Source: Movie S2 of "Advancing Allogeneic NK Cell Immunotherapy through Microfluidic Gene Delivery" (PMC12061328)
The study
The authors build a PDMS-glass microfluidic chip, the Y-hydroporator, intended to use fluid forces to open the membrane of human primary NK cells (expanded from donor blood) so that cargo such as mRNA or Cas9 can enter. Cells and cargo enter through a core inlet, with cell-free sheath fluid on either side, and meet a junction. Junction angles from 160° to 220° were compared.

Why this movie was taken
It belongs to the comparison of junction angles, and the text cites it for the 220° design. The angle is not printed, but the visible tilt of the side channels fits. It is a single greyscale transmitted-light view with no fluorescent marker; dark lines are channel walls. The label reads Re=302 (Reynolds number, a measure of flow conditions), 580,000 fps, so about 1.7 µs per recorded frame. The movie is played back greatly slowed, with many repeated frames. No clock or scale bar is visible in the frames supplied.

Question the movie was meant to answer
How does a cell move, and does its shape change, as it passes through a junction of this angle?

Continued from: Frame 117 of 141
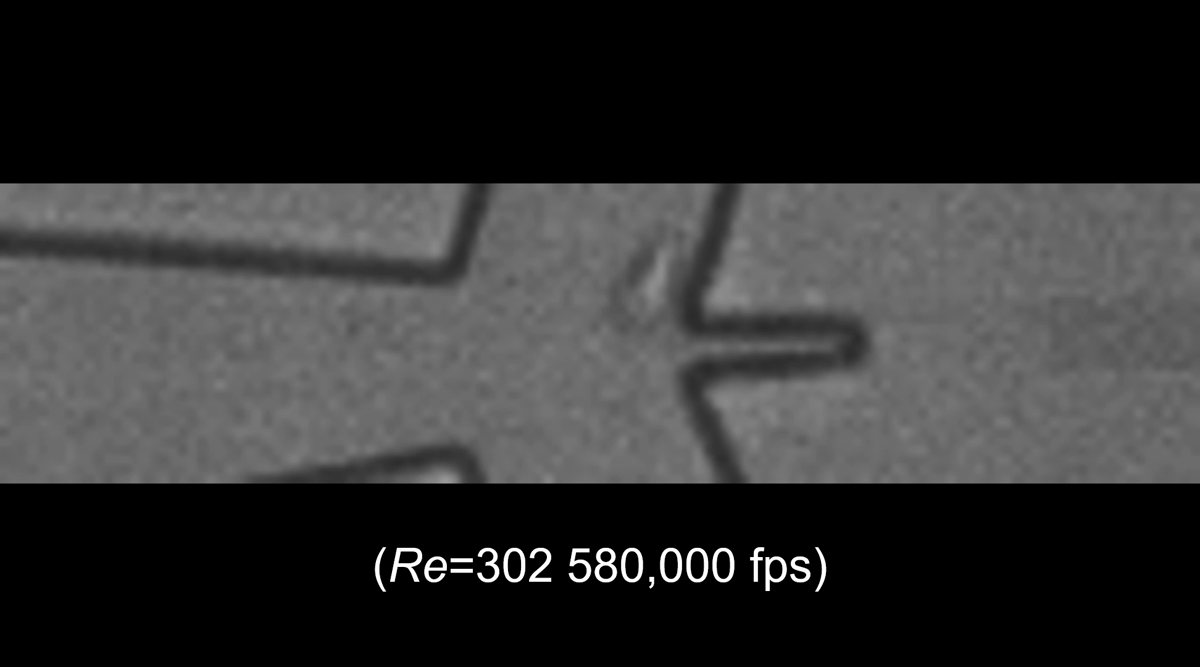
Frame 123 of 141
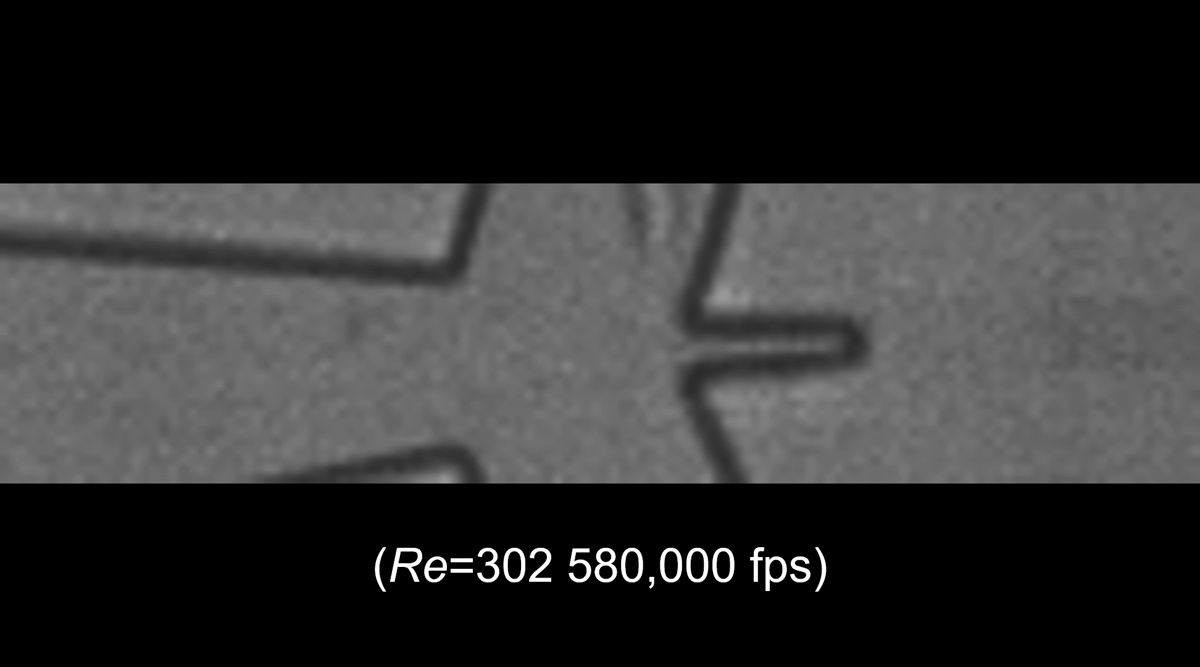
The outgoing stream is now carrying the NK cell out of view down the branch it had begun to enter, ending its residence at the stagnation region. Only its trailing part remains, as two dark flanks around a bright interior, and the junction behind it is empty, with no recognisable fragment left at the recess.

The flanks converge toward the junction, giving a tapered rear. Extension or shear in the accelerating outlet could draw out the membrane and cortex this way, but the streaking suggests motion smear, and the hidden front prevents any measure of length or recovery. Clear fluid now separates the cell from the opposing wall, so it did not stick there.

If each new picture is one recorded frame, the visible passage took roughly 15 µs. That is far too brief for active cortical remodelling, so these shape changes are probably passive. In other work, membrane resealing takes seconds or longer, so it would happen downstream, beyond this movie.

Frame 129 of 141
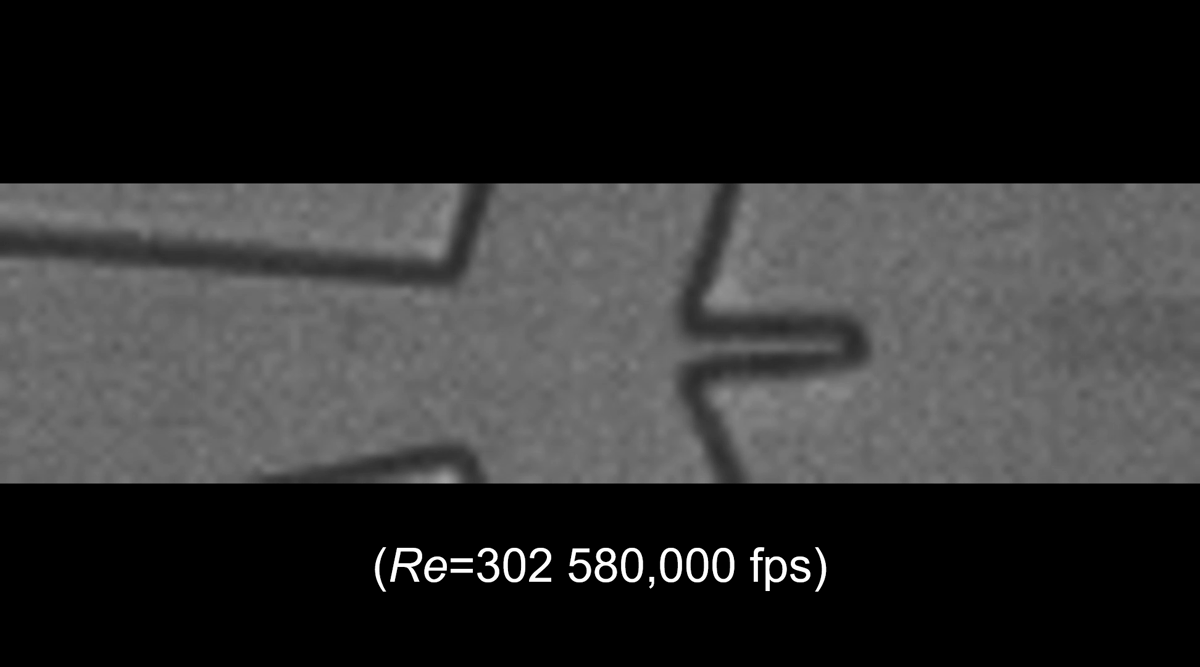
The outgoing stream has now cleared the NK cell from view. The trailing part seen in the branch is gone, and the inlet, junction and recess hold only fluid. No visible fragment or adhering remnant marks where the cell was braked. That argues against gross rupture or sticking here, but small blebs, leaked cytoplasm and nanoscale pores would not show in this view.

The cell left within one step, after several spent near the recess. This fits a brief hold where the dividing flow stagnates, then rapid removal once it was off the dividing line.

For this one cell, the movie supports a central approach, braking, a short upstream excursion with at most mild crosswise widening, and exit by one branch. No strong elongation appeared at any stage that motion smear could not explain. Whether the cell took up cargo or survived remains unknown. Elastic recovery and membrane resealing, if they occurred, would have continued downstream. No second cell is following, so cell-to-cell variation is untested.

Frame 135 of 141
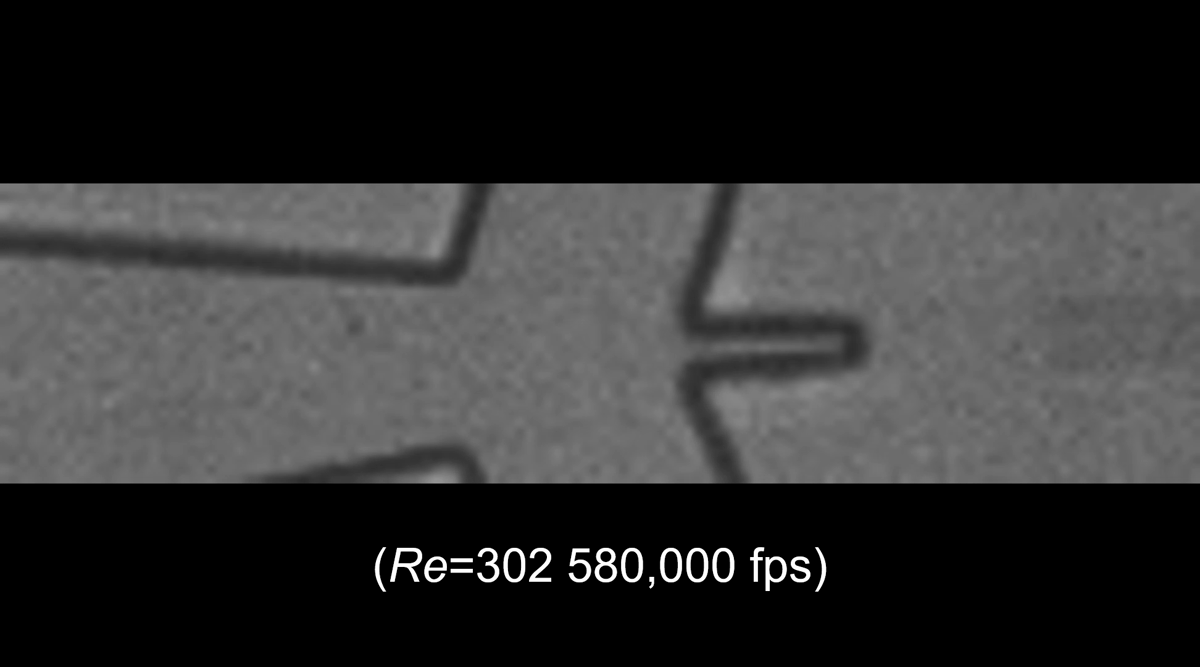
The junction again holds no recognisable cell, but this picture adds nothing about what followed: it is the opening empty picture shown again, down to its grain. It therefore cannot show that the NK cell stayed away after leaving. The evidence for a completed exit is the previous picture, in which the branch, junction and recess were already clear. The cause of the upstream excursion remains open between elastic rebound and local recirculation, because the clear fluid carries no tracer that would reveal its flow.

The small dark speck in the inlet keeps one place from picture to picture while the cell passes, so it is a mark fixed to the chip or optics. It is neither a second cell nor material shed by the first, which left by a side branch.

Pores, cargo uptake and survival would have to be tested in cells collected downstream.

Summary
The Y-hydroporator uses fluid forces to strain an NK cell's membrane and actin cortex, probably by focusing the cell onto a stagnation region. The title card of this movie states the authors' reading: no hydrodynamic elongation near the stagnation point at 220°. Frames 69–123 show ten different pictures, so if each is one recorded frame the visible passage took about 15 µs. Skipped pictures would make this a lower bound.

The cell travelled on the inlet's midline at nearly two cell widths per picture (75–87), sped up by about a fifth as it crossed into the junction (93) and reached the recess mouth (99), where it was braked sharply (105). It then moved back upstream by about half its width, with a slightly crosswise outline (111). By 117 it was oblique and beside the opposing wall. It left by one branch at 123 and was gone by 129.

These microsecond changes are too fast for active remodelling, so they are probably passive. The inlet speck is a fixed mark. Frame 135 repeats the picture of frame 62, so it is no evidence that the cell did not return.

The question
Movement is clear for one cell: a central approach (75–93), arrival at the recess mouth (99), braking (105), a short upstream excursion (111) and exit by one branch (117–123).

Shape change is weak at most. In the inlet, length and flank spacing do not change measurably, and a round cell smeared over about half of each interval would look as long as this one. At 111 the cell is only about 1.2 to 1.3 times wider across the inlet than along it, and its sideways motion could account for part of that. The oblique form at 117 lies along the direction of travel, as smear would. This agrees with the title card.

The companion movie at 200° and the same Re shows what stretch looks like. There the cell, also braked at the recess mouth, becomes about 1.7 and then 2 or more times longer across the inlet while its centre has hardly moved sideways, so smear of the whole cell cannot explain it. It also stays near the stagnation region for about six pictures, against four here. With one cell per angle, this supports weaker and briefer loading at 220° but does not establish it. Pores, cargo uptake and survival are not visible.

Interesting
1. The cell reverses before leaving (105–111). The 200° cell also moves back and forth in front of the recess, so the reversal is not special to 220°. In other work a cavity at a T-junction promoted recirculating flow (PMC8336510), and in simulations rigid particles entering a cross-slot near its mid-plane oscillate at Re 120 (PMC10372015). Recirculation could therefore suffice without elastic rebound. I am fairly sure of the reversal and unsure of the cause. Tracer beads, stiff and soft particles, and latrunculin-treated cells could separate these.

2. The 220° cell stays close to round where the 200° cell is drawn out. Side channels that lean away from the inlet may let the fluid turn less sharply, weakening the extension, or may clear the cell before it can stretch. Cell size and stiffness could also differ between two single cells. This is a guess. Many cells per angle, shorter exposures and a flow map would test it.

3. The cell arrived centred, within a few hundredths of its visible length from the midline, yet by 111 it was displaced by about a third of its length toward the branch it later took. The exit side was therefore set at the stagnation region and could not be read from the approach. Small disturbances there may set residence time, so uptake could vary between cells. Tracking many cells for position, size and residence, with downstream cargo and viability assays, preferably matched to individual cells, would test it.

